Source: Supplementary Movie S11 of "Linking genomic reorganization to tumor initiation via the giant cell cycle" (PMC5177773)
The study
The authors treat human ovarian cancer cell lines with one overnight dose of paclitaxel (500 nM in the main experiments), a drug that disables the mitotic spindle, return them to drug-free medium, and follow polyploid giant cancer cells by live fluorescence time-lapse.

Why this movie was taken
It is one of several recordings that track cell-cycle phase in giant cells. Paclitaxel-treated Hey cells carry FUCCI, a red protein fused to Cdt1 and a green protein fused to geminin. Red means G1; yellow, the G1-to-S transition; green, S, G2 and early M; colourless, late M to early G1. The signal marks nuclei; cell outlines are not labelled. Single panel, one frame every 30 min, about 95 h in total. The methods say cell-cycle recordings began on recovery day 1, but the start is not given for this movie. No clock is printed. Scale bar 50 µm.

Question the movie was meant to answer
How do the cell-cycle phase, number and size of the nuclei in a multinucleated giant cell change over time, and how do nuclei in the same cell compare?

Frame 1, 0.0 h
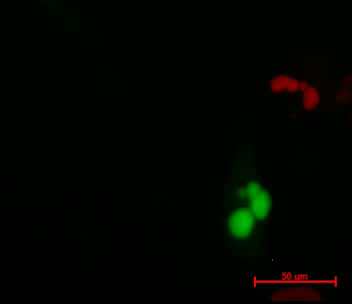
These are Hey ovarian cancer cells that survived paclitaxel, carrying a reporter built on timed protein destruction. Cdt1, which licenses replication origins, accumulates in G1 and is degraded as S phase begins. Geminin, which blocks relicensing, builds up through S and G2 until the APC/C destroys it in late mitosis and G1. Paclitaxel stabilises microtubules and cripples the spindle, and in other work cells often slip out of mitosis without dividing, rebuilding envelopes around scattered chromosome groups. The movie asks whether the resulting nuclei keep cycling, together or independently, and whether they grow, fuse or split.

Two clusters of unequal nuclei, probably each one multinucleated cell, are at opposite phases. One has geminin in two large nuclei, about 15–20 µm long, and in smaller bodies beside them, placing it in S, G2 or early M; the intact, rounded nuclei favour S or G2. Faint geminin haze around them probably marks shared cytoplasm. The other cluster holds Cdt1 in a lobed nucleus, an oval one and a small body between them, so it is in G1. Within each cluster the phases match, as expected if nuclei share cytoplasmic regulators, but neighbouring cells are not synchronised. Without outlines, cell membership remains an inference.

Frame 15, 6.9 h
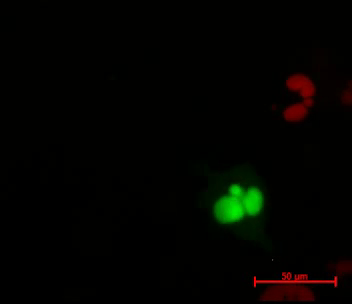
The geminin-positive cell is still advancing through S or G2, with its nuclei in step. Geminin brightens gradually in both large nuclei and the small bodies, as expected while APC/C is off and the protein accumulates. The nuclei stay rounded and distinct, with no sign of mitotic entry. The larger one looks slightly bigger, about 19 µm across, which would fit DNA replication and import, though flattening or brighter signal could contribute.

The nuclei also draw together, while the faint geminin-filled cytoplasm changes from an elongated shape to a broader, angular one and moves with them. This strengthens the case for one shared, crawling cell, with its cytoskeleton probably repositioning the nuclei. The two small bodies now appear as one bright body against the large nucleus; overlap is as likely as fusion.

The neighbouring cell keeps Cdt1 throughout, so it remains in G1 for these seven hours. Its nuclei swing from an open arc into a C shape without merging, and a faint Cdt1-positive fragment travels alongside, probably a micronucleus of that cell.

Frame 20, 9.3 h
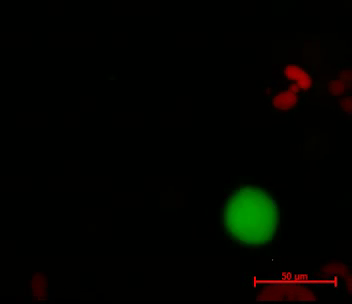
The geminin-positive cell has entered mitosis, and its nuclei did so together. The separate nuclei and small body persist until 8.3 h. By 8.8 h all have lost their boundaries, and geminin fills one sphere about 35 µm across. Nuclear envelope breakdown, probably triggered by CDK1–cyclin B in the common cytoplasm, best explains this release within one 30-minute interval. The spread cytoplasm also retracts into the sphere, as expected of mitotic rounding. One sphere replacing all the nuclei strongly supports a single multinucleated cell, so the earlier nuclei were probably in G2 by 6.9 h.

Geminin looks dimmer than in the nuclei, but dilution through the cell can account for that. Its persistence suggests APC/C has not yet destroyed it, placing the cell before anaphase. Chromosomes and spindle are unlabelled, so their arrangement is unknown. Rounding before death is less likely but not excluded.

The neighbour remains in G1: its nuclei shift and bend but stay Cdt1-positive, so mitotic entry is not shared between cells.

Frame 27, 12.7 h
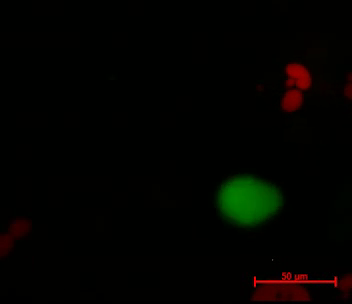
The giant cell stays in mitosis, now about four hours after its nuclear envelopes broke down. Geminin still fills the whole cell and no separate nuclei reappear, so full APC/C activation and mitotic exit have not occurred. Such a delay fits a spindle checkpoint held on by many unattached or badly attached chromosomes, probably from residual drug damage or extra centrosomes, though neither spindle nor chromosomes are labelled.

The cell keeps its mitotic rounding until about 10.3 h, then bulges on one side and by 11.8 h becomes pear-shaped, about 40 µm long. Uneven cortical tension or early loss of rounding could cause this; with no furrow, it is not evidence of cytokinesis. Geminin dims modestly, most clearly by 12.7 h, perhaps from slow destruction leading to slippage, although thinning could contribute.

The neighbour remains in G1. Its Cdt1-positive nuclei rearrange without merging, and its presumed micronucleus drifts a few micrometres outward.

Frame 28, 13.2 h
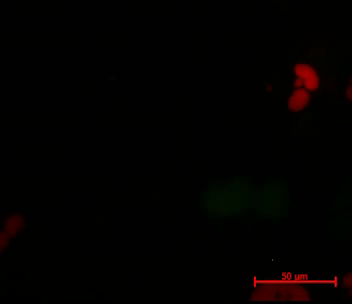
The giant cell is leaving mitosis. After about four hours of persistence, geminin falls to a trace within one 30-minute interval, best explained by abrupt APC/C activation as the spindle checkpoint is satisfied or overridden. Neighbouring nuclei keep their Cdt1 signal, so this is not a general loss of fluorescence. Sudden membrane rupture and leakage could also empty the cell.

The remaining geminin outlines a longer body, roughly 50–55 µm, with two unequal lobes separated by a darker gap. This fits anaphase elongation with a cleavage furrow, so the cell is probably attempting cytokinesis rather than simply slipping out of mitosis. The signal is too faint and blocky to show whether the lobes have separated, and chromosome segregation is unlabelled. The modest earlier dimming therefore need not have meant slippage. The cell should now be in FUCCI's colourless window; no Cdt1-positive daughter nuclei are visible yet.

The neighbour remains in G1, its nuclei and presumed micronucleus moving together by about 5 µm.

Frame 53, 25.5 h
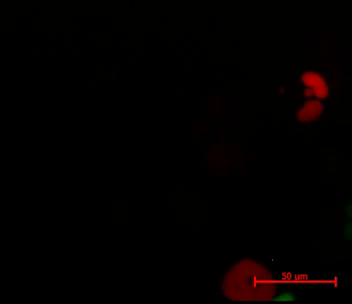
The giant cell has returned to G1 with several nuclei, with hardly any colourless gap. Its geminin is at most a trace by 13.7 h, completing APC/C-driven clearance, and a very faint Cdt1 patch, about three times background, is already present at the mitotic site. The patch drifts about 15 µm toward the G1 neighbour by 16 h and slowly strengthens. From about 20–22.5 h separate patches join it on the side facing that neighbour, and by 25.5 h unequal patches spread over some 35 µm, about 25–60 µm from the mitotic site. This slow rise fits fresh Cdt1 synthesis and import into re-formed nuclei. An untreated Hey cell in the same study likewise shows Cdt1 within an hour of losing geminin. The near-continuous signal makes the lineage likely, and rupture at mitotic exit unlikely; whether cytokinesis finished remains unknown, because the patches could belong to one cell or two.

The neighbour keeps Cdt1 in all its nuclei, now beyond 25 h, suggesting a prolonged or arrested G1. Near the lower edge, a single Cdt1-positive nucleus about 33 µm wide, with dark spots that are probably nucleoli, shows that giant cells can also carry one huge nucleus. The geminin-positive body beside it probably belongs to another cell.

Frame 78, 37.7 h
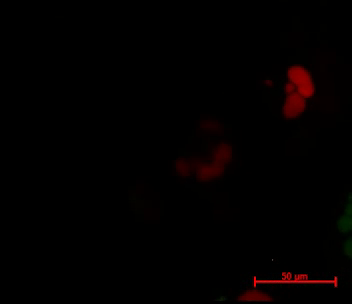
The giant cell is settling into G1 as one multinucleated cell, and nuclear separation has outlasted its mitosis. Cdt1 rises slowly in all its nuclei over about 12 h, resolving the earlier patches into four or so unequal bodies, roughly 10–17 µm long, in a ring 35–40 µm across. They shift as a group, so they probably share cytoplasm. Cytokinesis therefore probably failed or regressed. A second product is not excluded: from about 30 h a very faint, blurred Cdt1 patch lies some 50 µm from the ring, on the side away from the neighbour, and keeps pace with it. That patch could be a sister cell or an unrelated cell out of focus. No geminin appears in the ring, so S phase has not visibly begun 24 h after mitotic exit. Its nuclei brighten together but unequally, perhaps through different import capacity or focal depth.

The neighbour stays in G1 beyond 37 h. Its two large nuclei overlap at 33.8 h, with a brighter strip where they cross, then become distinct again with unequal Cdt1, which argues against fusion.

At the right-hand edge, a cluster of geminin-positive nuclei, probably another multinucleated cell in S or G2, again shows matched phases. The single huge nucleus keeps Cdt1 as it drifts out of view.

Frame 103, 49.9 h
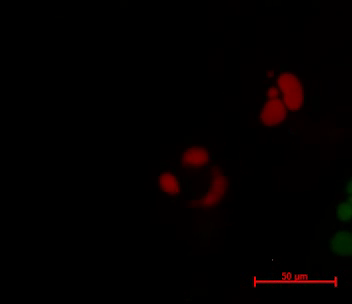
The giant cell remains in G1 with separate nuclei, nearly 37 h after mitotic exit. Cdt1 rises overall and no geminin appears, so S phase has not visibly begun. A long G1 could reflect p53–p21 signalling after the faulty mitosis, but that is a guess.

Its nuclei now form two compact ovals, about 14 and 16 µm long, and a crescent of roughly 25 µm around a dark centre, perhaps a hub of centrosomes and microtubules. The crescent replaces the adjoining right and lower bodies, which join into a curved band by 39.7 h; fusion, overlap or one lobed nucleus could explain it. Around 44–46 h the upper nucleus dims while the lower body brightens, then both reverse, favouring changing focal depth over different Cdt1 import.

The neighbour stays in G1 to 50 h, its nuclei unfused and now nearly equal in Cdt1. They move about 10 µm toward the giant cell, and the presumed micronucleus comes closer to them. The cluster at the right-hand edge retains geminin in all visible nuclei, consistent with a long, shared S or G2.

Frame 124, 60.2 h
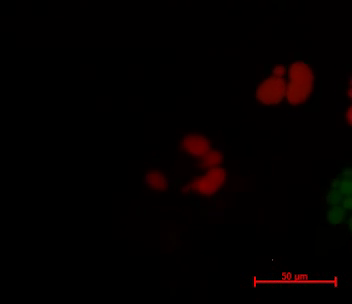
The giant cell stays in G1, about 47 h after mitotic exit, with Cdt1 but no detectable geminin in its nuclei. From 53.4 h its crescent resolves into a small upper body and a larger lower one with a thin tail, so the curved band at 49.9 h was not a stably fused, smooth nucleus. Overlapping nuclei moving apart, or a lobed nucleus constricting, could explain this without mitosis. The leftmost nucleus dims and drifts outward, opening the ring, perhaps as cytoplasm spreads and focal depth changes.

The neighbour keeps Cdt1 beyond 60 h. Its large nuclei enlarge modestly, the longer from about 24 to 27 µm, through growth or flattening. A slight geminin tint in both at 60.2 h could herald S phase but is too weak to call. Its presumed micronucleus fades by 56.8 h, possibly through rupture, overlap or defocus.

At the right-hand edge, many small geminin-positive nuclei return to view. Because the cluster was largely out of view near 56.8 h, fragmentation cannot be inferred.

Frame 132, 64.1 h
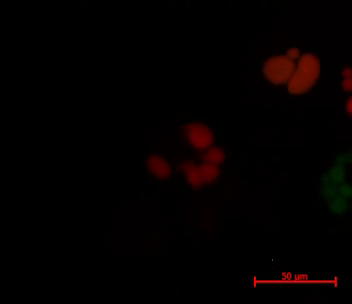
The neighbouring cell is leaving its long G1, and its nuclei are doing so together. Geminin, just detectable at the last time point, now rises steadily in both large nuclei while Cdt1 stays constant, giving the double signal of the G1-to-S transition; extrapolating the rise back places its start near 59 h. APC/C-Cdh1 is probably being switched off, sparing geminin before any Cdt1 is lost. The giant cell's nuclei show no such gain, so this is not a field-wide colour change. Geminin looks slightly stronger relative to Cdt1 in the rounder nucleus, but the lag, if real, is small. The small body between them shifts too, suggesting it imports geminin and shares their cytoplasm. The fainter, outer micronucleus does not return; it was closing on this small body when last seen, so overlap or fusion is as possible as rupture.

The giant cell stays in G1, about 51 h after mitotic exit. Its lower body becomes visibly two-lobed from 61.7 h, consistent with nuclear reshaping or overlapping nuclei sliding apart, without mitosis. The cluster at the right-hand edge retains geminin.

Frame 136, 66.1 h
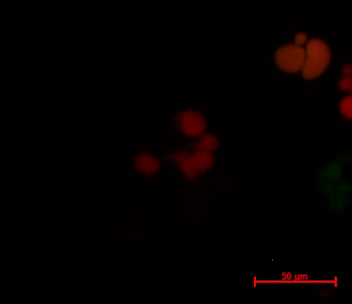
The neighbouring cell is still crossing from G1 into S, with its nuclei in step. Geminin gains slightly more on Cdt1 in both large nuclei, while Cdt1 remains strong. More than four hours after geminin began its steady rise, this overlap suggests that APC/C-Cdh1 is weakening before most of the Cdt1 reporter has been destroyed. The small body now shows the mixed signal clearly, strengthening the case that it imports geminin from the same cytoplasm. A thin dark boundary persists between the two large nuclei as they press together, so they have not fused. All three move about 10 µm away from the giant cell, probably as their cell crawls.

The giant cell stays in G1, about 53 h after mitotic exit, its Cdt1-positive nuclei travelling some 8–9 µm together.

At the right-hand edge, the geminin-positive nuclei dim and blur. Defocus is likely; early envelope breakdown is possible, but no rounding supports it. Above them, three unequal Cdt1-positive bodies probably belong to another multinucleated cell in G1.

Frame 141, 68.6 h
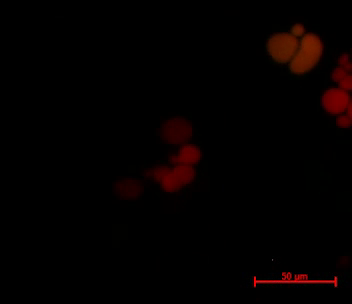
Geminin keeps rising in the neighbouring cell with its nuclei in step, now some nine to ten hours after it first appeared. It climbs in both large nuclei and the small body, while Cdt1 hardly changes, so the shift in balance comes from geminin accumulating rather than Cdt1 being destroyed. Retained Cdt1 need not mean that S phase is waiting: an untreated Hey cell in the same study carries both markers for about 12 h, right up to mitosis. APC/C-Cdh1 is therefore probably off, and S phase may already have begun. The longer nucleus curves around the rounder one without fusing.

The giant cell stays in G1, about 55 h after mitotic exit, without detectable geminin. Its lower nuclei dim while the upper and leftmost brighten, then both reverse within one interval at 68.1 h. That is too reciprocal for Cdt1 turnover and indicates nuclei at different depths. All travel 10–19 µm away from the neighbour, the leftmost farthest.

At the right-hand edge, the Cdt1-positive cell shows at least six unequal nuclei, all in G1. The geminin-positive cluster fades over two hours, as the faint Cdt1 patches around the giant cell also vanish; a changed focal level is the simplest explanation, though departure or geminin destruction is possible.

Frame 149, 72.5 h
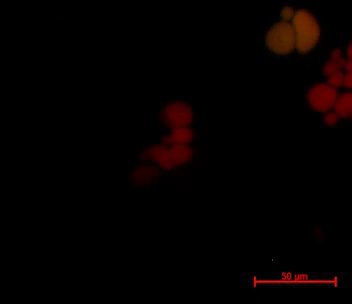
Geminin continues to build up in the neighbouring cell, in step across its nuclei, about 13 h after it first appeared. The two large nuclei and small body all shift toward geminin, mainly because geminin rises; Cdt1 holds steady in the longer nucleus and falls by only about a tenth in the rounder one. This fits APC/C-Cdh1 staying off, with little destruction of the Cdt1 reporter so far. The rounder nucleus and small body look slightly ahead of the longer one, chiefly because they hold less Cdt1, not because they hold more geminin. Different import, slight Cdt1 loss or unequal depth could cause that. The longer nucleus swings alongside the rounder one and flattens against it, but a dark boundary persists, so they remain unfused.

The giant cell stays in G1, about 59 h after mitotic exit, without detectable geminin. Its leftmost nucleus returns some 13 µm toward the others, so its earlier outward movement was reversible, consistent with shared cytoplasm.

The cell at the right-hand edge moves into view, revealing about ten nuclei, roughly 5–18 µm across. All carry Cdt1, so even very unequal nuclei share G1; the higher count reflects entry, not fragmentation.

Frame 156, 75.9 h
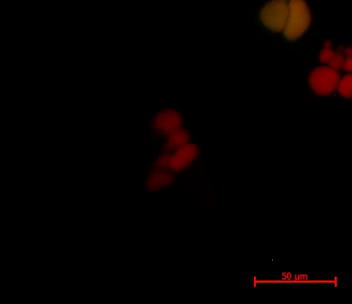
Geminin keeps accumulating in the neighbouring cell, rising by more than a third in both large nuclei, while Cdt1 in neither falls appreciably. About 17 h after geminin first appeared, the balance is therefore still changing by geminin gain, so APC/C-Cdh1 is probably fully off and Cdt1 destruction has had little effect. Because this cell line can retain Cdt1 beyond the G1-to-S boundary, as an untreated cell in the same study does, the nuclei may be well into S phase. The rounder nucleus still has proportionally more geminin, though its absolute geminin is no higher and it simply holds less Cdt1. They remain unfused, with a dark boundary between them. The cell crawls about 14 µm away from the giant cell, carrying its small body out of view by 75 h, so that body's phase can no longer be followed.

The giant cell stays in G1, about 63 h after mitotic exit. Its leftmost nucleus moves another 9 µm inward, and the lower body now shows a sharper, brighter oval over a dim partner, favouring overlapping nuclei at different depths.

The cell at the right-hand edge gains Cdt1 across its visible nuclei, probably accumulating it together in G1, although focus may contribute. Its small lower nucleus slides around the larger ones before disappearing, probably past the edge.

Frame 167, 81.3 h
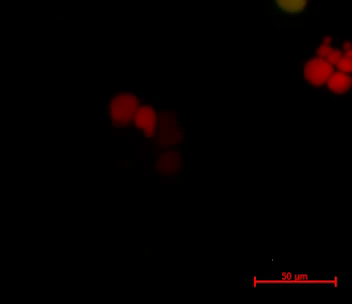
Geminin continues to rise in the neighbouring cell about 22 h after it first appeared, with Cdt1 still retained. The rounder nucleus approaches an even mix of the two markers as it reaches the edge, ahead of the longer one, which holds more Cdt1 when last seen at 79.3 h; neither becomes geminin-dominated. Cdt1 stays almost level in both nuclei while they are fully visible, so the difference reflects how much Cdt1 each holds more than a different rate of destruction, and unequal depth could add to it. The cell is crawling out of view, so only part of the rounder nucleus can still be followed and whether it goes on to mitosis is unknown.

The giant cell stays in G1, about 68 h after mitotic exit, with no detectable geminin. Its roughly five nuclear bodies unfold into a chain, and the leading nucleus moves nearly 30 µm away from the neighbour. That nucleus dims around 79 h and recovers by 81.3 h, just as the trailing nuclei fade; such reversal favours changing depth over Cdt1 destruction.

The cell at the right-hand edge retains strong Cdt1 in all its unequal, still separate nuclei, so it too remains in G1.

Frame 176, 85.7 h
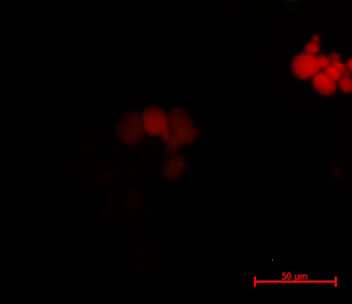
The giant cell stays in G1, about 72 h after mitotic exit, its Cdt1-positive nuclei still separate. The leading nucleus dims sharply by 82.8 h and partly recovers, while its neighbour and the trailing bodies brighten unevenly. Such reversals again favour nuclei shifting in depth over Cdt1 destruction. The chain folds into an arch as the leading nucleus swings back about 13 µm, probably through cytoskeletal pulling. The lowest body has a slightly mixed tint, too weak to call geminin.

From about 83.8 h, very faint Cdt1 patches reappear beside the giant cell in an arc roughly 80 µm long. Similar dim patches accompanied it from about 30 to 66 h and then vanished as the geminin-positive cluster also faded, so they are probably Cdt1-positive nuclei lying out of focus, perhaps in a neighbour or sister cell, rather than a cell newly entering G1.

The cell at the right-hand edge crawls about 9 µm inward, revealing more nuclei, all strongly Cdt1-positive. Its cluster loosens without nuclear fusion or splitting. The neighbour is now almost entirely out of view, so its S-phase progress cannot be followed.

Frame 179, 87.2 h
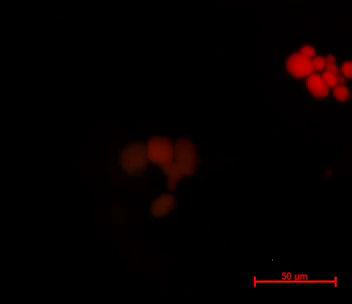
The giant cell is probably beginning to leave its long G1, about 74 h after mitotic exit. A weak geminin signal joins Cdt1 in its leftmost and lowest nuclei, strengthens by 86.7 h and persists, while the central nucleus loses some Cdt1 and shows a slighter shift. The right-edge cell keeps pure Cdt1, so this is not a field-wide change, and the tint noted at 85.7 h was probably its start. Geminin is in fact nearly equal in these three nuclei; the central one looks behind because it holds more Cdt1. That matched rise is what APC/C-Cdh1 weakening throughout one shared cytoplasm would produce. The nuclei stay unfused and travel together by about 18 µm, the lowest going farther and pulling clear of the thin tail.

The faint patches nearby scarcely change in Cdt1, as expected of nuclei out of focus.

In the right-edge cell, a protruding pair of small nuclei folds against the largest by 86.7 h; one disappears from view, through overlap or fusion.

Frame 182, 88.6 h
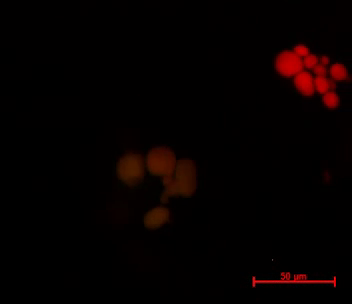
The giant cell is now clearly leaving G1, about 75 h after mitotic exit, and all its visible nuclei are taking part. Geminin rises through 88.1 and 88.6 h in the leftmost and lowest nuclei, and the central and right nuclei and the thin tail now carry the mixed signal too. This supports APC/C-Cdh1 weakening throughout a common cytoplasm. The central nucleus still has the lowest geminin relative to Cdt1, partly because it holds the most Cdt1, although a small lag is possible. Cdt1 persists everywhere, as it did when the neighbour began to gain geminin, so the change comes from geminin accumulation; retained Cdt1 does not show whether replication has started. The nuclei stay separate and move 6–13 µm in the same general direction, the right one farthest, while the tail looks beaded, perhaps from small adjoining nuclei.

The right-edge cell crawls about 7 µm inward, exposing another nucleus fully and opening gaps between small ones. All keep strong Cdt1 without visible geminin, so it remains in G1, confirming that the giant cell's shift is its own.

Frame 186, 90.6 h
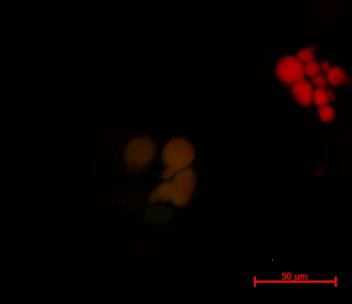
The giant cell keeps gaining geminin, about 77 h after mitotic exit, with its nuclei nearly in step. Geminin rises by about 60% in both the central and right nuclei, to similar levels, and the central one's mixed signal comes close to that of the right nucleus and tail. Its earlier lower balance therefore mostly reflected its stronger Cdt1, with at most a short lag. Cdt1 is held in these nuclei, so the shift is geminin accumulation with APC/C-Cdh1 off, and says little about whether DNA replication has begun. A dark boundary separates the central and right nuclei, which remain unfused, while the tail broadens against the right one.

The lowest nucleus nearly vanishes between 90.1 and 90.6 h, leaving a faint trace. Different ligases destroy Cdt1 and geminin, so their near-simultaneous loss here is unlikely to be a phase change. A move out of focus is likeliest, as the leftmost nucleus dims and partly recovers; nuclear-envelope rupture is possible.

The right-edge cell stays in G1, its cluster lengthening as the lowest nucleus moves about 9 µm and a faint small Cdt1-positive body emerges.

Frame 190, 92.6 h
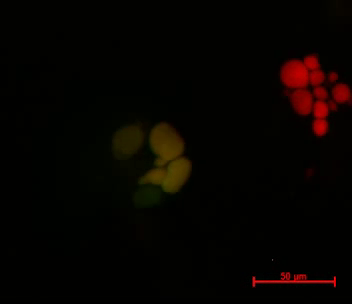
The giant cell accumulates geminin faster, about 79 h after mitotic exit, with its main nuclei still broadly in step. Geminin nearly doubles in the central and right nuclei and the tail while their Cdt1 stays level, and a faint geminin haze begins to show around the nuclei, probably in shared cytoplasm. The leftmost nucleus also gains geminin but loses about a quarter of its Cdt1 signal.

The lowest nucleus reappears with mostly geminin: by 91.6 h its geminin is back to its earlier level, but Cdt1 remains near a quarter of it; the signal then fades and partly recovers. Nuclei of this cell thus differ clearly in marker balance. The lowest may have advanced first, with its Cdt1 destroyed, yet most of that loss came within one 30-minute interval and the nucleus flickers. A change in depth that affects the two markers unequally, or envelope rupture followed by selective geminin recovery, are alternatives, so true asynchrony is possible but not established.

A boundary now separates the tail from the right nucleus, favouring touching bodies over fusion. The visible nuclei travel about 9–14 µm together, and the central one becomes oval.

The right-edge cell stays in G1, its strongly Cdt1-positive nuclei rearranging by 4–11 µm without fusing.

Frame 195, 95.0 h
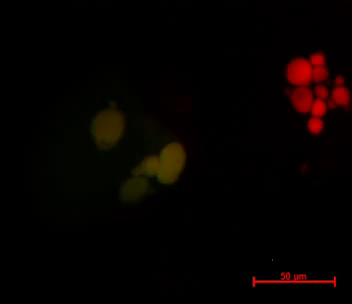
The giant cell still carries geminin with Cdt1, about 82 h after mitotic exit, so it has left G1 but gives no sign of mitosis. Both markers persist in the right nucleus and tail with little change in balance. The leftmost nucleus looks mostly geminin-positive at 93.1–94.5 h, then its Cdt1 signal doubles within one interval, and it and the lowest nucleus show mixed signal again at 95.0 h. Cells do not normally re-enter G1 this fast, so the earlier difference between nuclei is not secure evidence of asynchronous S phase; depth affecting the markers differently or Cdt1 import could explain it.

In that same interval the central nucleus, some 25 µm long, disappears, leaving only a faint trace. A geminin haze spreads at once around the remaining nuclei, over roughly 80 µm, and offsets most of the geminin lost from the nuclei. Envelope rupture, with geminin released into shared cytoplasm and some Cdt1 re-imported by other nuclei, fits this well; movement out of focus remains possible, because nothing marks the envelope. The remaining nuclei neither round up nor lose their boundaries, arguing against mitosis. The leftmost moves about 14 µm outward.

The right-edge cell ends in G1, its unequal Cdt1-positive nuclei shifting a few micrometres without fusing.

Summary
In these paclitaxel survivors, timed destruction sets the reporter: APC/C removes geminin from mitotic exit through G1, and other ligases remove Cdt1 later. In the original FUCCI probe that ligase is SCF-Skp2 (PMC10958192), though this line's Cdt1 fragment is not stated. The followed giant cell began with geminin in several nuclei, probably in late S or G2. All lost their boundaries by 8.8 h, when the cell rounded into mitosis. Geminin fell abruptly at 13.2 h as the cell elongated, apparently with a furrow, and was at most a trace by 13.7 h. Very faint Cdt1 was already present at the mitotic site then, and resolved into separate nuclei that probably belong to one cell, so cytokinesis probably failed or regressed. That cell stayed in G1 until geminin joined Cdt1 from about 86 h, and it carried both markers at 95 h, when its largest nucleus abruptly vanished and geminin haze spread around the others. A neighbour held G1 for about 59 h, then gained geminin for over 20 h with Cdt1 almost unchanged until it left view. A third, many-nucleated cell showed only Cdt1 through 95 h.

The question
The movie answers this partly. Nuclei within a cell share a phase to a good approximation: geminin at 0 h, joint mitotic entry at 8.8 h, and Cdt1 or mixed signal at 66.1, 85.7 and 88.6 h. From about 91 to 94.5 h the giant cell's lowest, then leftmost, nuclei were geminin-rich while the others were mixed. That could be true asynchrony, but the difference arose and partly reversed within single intervals, so depth or leakage may explain it. Cells are not synchronised with each other. In the giant cell, two large nuclei with small bodies gave way, through one mitosis, to four or five unequal nuclei. These grew from about 10–17 µm long at 37.7 h to as much as 25 µm by 94.5 h, though flattening may contribute. No stable fusion or interphase splitting was established. Missing outlines, very faint signal from 14 to 25 h and nuclei leaving focus limit lineage and counts.

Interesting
First, the mitosis at 13.2 h looked like attempted division, yet a multinucleated cell followed. A furrow may have regressed, perhaps over lagging chromatin; alternatively a daughter left, and a very faint Cdt1 patch about 50 µm away from about 30 h could be one, or an unrelated defocused cell. My confidence is moderate to low. Membrane and histone reporters would show furrow and chromosomes.

Second, the giant cell resumed geminin accumulation about 73 h after mitotic exit, and the neighbour did so after at least 59 h in G1. Long arrest therefore seems reversible in some giant cells, possibly through decaying p53–p21 signalling. I am confident of the delay, fairly confident of the lineage because faint Cdt1 bridges the mitotic exit, and the mechanism is a guess. A live p21 or CDK2 reporter, with p21 knockdown, would test it.

Third, Cdt1 and geminin overlapped for over 20 h in the neighbour. This need not mean a stalled G1-to-S transition: an untreated Hey cell in the same study carries both for about 12 h, up to mitosis, and a multinucleated giant cell in another of its recordings carries both for about 30 h before losing geminin with its nuclei intact. In this line the double signal can probably span S and G2, so it marks the start of geminin accumulation, not the length of the transition. EdU pulses with a PCNA reporter would time replication in each nucleus, and confocal stacks with an envelope marker would separate true lags from depth and rupture.

